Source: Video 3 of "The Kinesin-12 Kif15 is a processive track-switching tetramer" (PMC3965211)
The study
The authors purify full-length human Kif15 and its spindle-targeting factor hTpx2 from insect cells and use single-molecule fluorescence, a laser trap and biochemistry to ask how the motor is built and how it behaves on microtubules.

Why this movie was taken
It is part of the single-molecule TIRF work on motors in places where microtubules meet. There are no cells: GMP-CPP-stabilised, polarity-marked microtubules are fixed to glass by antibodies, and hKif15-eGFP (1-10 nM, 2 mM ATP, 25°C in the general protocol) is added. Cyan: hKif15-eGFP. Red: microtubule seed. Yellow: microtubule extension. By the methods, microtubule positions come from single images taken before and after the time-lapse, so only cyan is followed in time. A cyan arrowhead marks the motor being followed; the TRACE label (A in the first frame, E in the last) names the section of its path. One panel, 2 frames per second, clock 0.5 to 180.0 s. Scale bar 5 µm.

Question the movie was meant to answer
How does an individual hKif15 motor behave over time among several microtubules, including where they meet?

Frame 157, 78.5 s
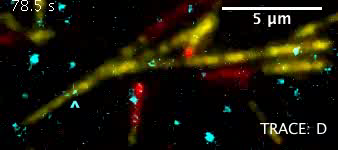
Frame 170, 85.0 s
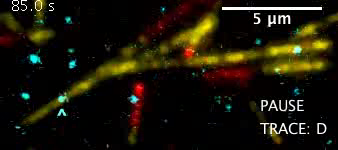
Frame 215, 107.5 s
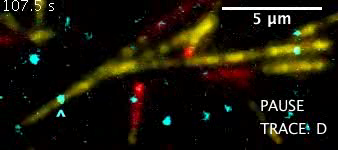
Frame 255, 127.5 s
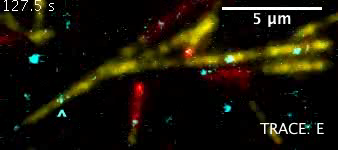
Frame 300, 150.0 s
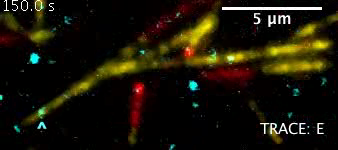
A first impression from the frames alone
The long pause lies where the arm changes from thick and strongly labelled to thin and weakly labelled, so the motor may have been held at the end of one filament in a bundle. Seen: in the close-ups the arm is wider and its extension label stronger from the bend outward, then becomes thinner and weaker for the rest of its length. The marked motor stops about 0.2-0.3 µm outward of this change, stays from about 84 to 130 s, then continues on the thin part. My earlier note ruled out end arrest because about 2 µm of arm lay ahead. Inference: if two overlapping filaments become one here, the motor could have walked to the end of the shorter one, been held there, and left by gripping the longer one. This would account for the place, the length and the end of the pause, as well as the authors' SWITCH label. It would also be a case of end retention followed by escape through a second contact. Uneven extension labelling is the main alternative.

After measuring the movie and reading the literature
Long motor stop before switching microtubules, already plotted
In one event, a single kinesin-12 motor stopped for about 47 seconds partway along a microtubule bundle and then moved on more slowly; the authors already draw this as a stop where one microtubule ends and a switch to another, but the visible thinning of the bundle lies about 0.7 µm before the stop, so the movie does not show that a filament ends there.

The test this idea needs, finding where the shorter microtubule ends, cannot be run on this movie, and the nearest substitute came out against it. Everything below rests on one motor and one long stop.

A full-length kinesin-12 motor has two pairs of heads, so it could be caught at the end of one microtubule and leave by gripping another. The first reader proposed that here. The stop is real: the motor holds one place, within 0.05 µm, from 84 to 131.5 s, having arrived at about 130-170 nm/s and leaving at 42-54 nm/s. The arm is also thicker inward and thinner outward; width goes from about 500 to 350 nm and tubulin signal roughly halves. But that change lies 0.66-0.84 µm before the stop, not 0.2-0.3 µm, and the motor runs through it. On the two sides of the stop, width and signal match. Channel misregistration is at most about 0.2 µm. The thick part is no plateau, and label elsewhere varies about 2.5-fold, so brightness cannot count filaments.

The motor's sideways position also gives no support for a switch at departure. It shifts by roughly 80-90 nm on arrival and only about 20-35 nm on leaving, within what registration and fitting allow.

The source paper already contains the proposed story. Figure 3C draws microtubule 3 ending where the motor stops and marks Switch 2 to microtubule 4 at about 130 s. The text reports the switch but does not say the motor was held at an end. The best support is the paper's statistics: pauses during runs last at most about 22 s, end dwells reach over 152 s. Its Figure 6 also draws end dwelling, switching and gaps in a fibre. I therefore still prefer end dwell and switch, at about 50%, as inference.

The main rival is an unusually long pause on one filament. A local cause is also possible: a dim fixed cyan spot lies about 0.27 µm inward of the stop throughout and shows faintly in the published kymographs, but the motor does not stop on it. Single kinesin-1 does not pause preferentially at annealed defects; kinesin-12 may differ.

The event repeats in 0 of 2 other movies opened, neither of which has a known filament end in a bundle. Video 2's motor crosses a large drop in label without a long stop, so a drop in label alone did not stop that motor. What is left is a caution about one published drawing. Raw tubulin images or super-resolution of the same field would decide it.

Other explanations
1. Unusually long pause on the lattice of one filament, with patchy label (about 0.27). For: tubulin is the same on both sides of the stop; the same motor slows or pauses briefly at about 55-58, 74-77 and 150-160 s. The sideways shift on arrival would fit a motor already on the outer filament before it stopped. Against: 47 s exceeds the published on-run maximum of 22 s.

2. Local obstacle, surface contact or lattice damage (about 0.15). For: a fixed cyan spot nearby throughout; two motionless particles on microtubule 1 in the published kymograph. Against: the motor stops about 0.27 µm beyond the spot. Single kinesin-1 did not pause preferentially at annealed defects.

3. Both head pairs bridging two filaments without an end (about 0.06). This is the authors' pause model at intersections; no crossing is visible at 2.70 µm.

4. Artefact (about 0.02). No duplicated frames; no drift that could make or hide the stop.

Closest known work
PMC3965211 (source paper, opened; checks and figures): the nearest work, same event and same reading in Figure 3C. Left as new: only that the measurable thinning lies about 0.7 µm before the stop, and that a fixed spot lies near it.
PMC4600729 (opened in part): dimeric kinesin-5 pauses about 7 s at plus ends; no escape to a second microtubule in the passages read.
PMC5347089 (opened in part): single kinesin-1 dissociates early but does not pause preferentially at annealed defects.
PMC3762337 (abstract only): dynein pauses and often reverses at antiparallel overlaps; different motor, no filament end.

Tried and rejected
Brightness as a filament count: rejected, label varies about 2.5-fold on another stretch. Misregistration or drift as the cause of the gap: offsets of about 0.4 px vertically and 0 to about 4 px horizontally, against a gap of 13-17 px. Sideways jump at departure: only about 20-35 nm and comparable to its errors and to registration; the clearer shift is on arrival. Other motors as a test of the site: none crosses it. Video 2: the first profile line left the filament at its lower end, so the ridge was followed instead; the automated motor track there was lost after about frame 69, and the kymograph was used for the motion. Searches found no closer end-dwell-then-escape case.

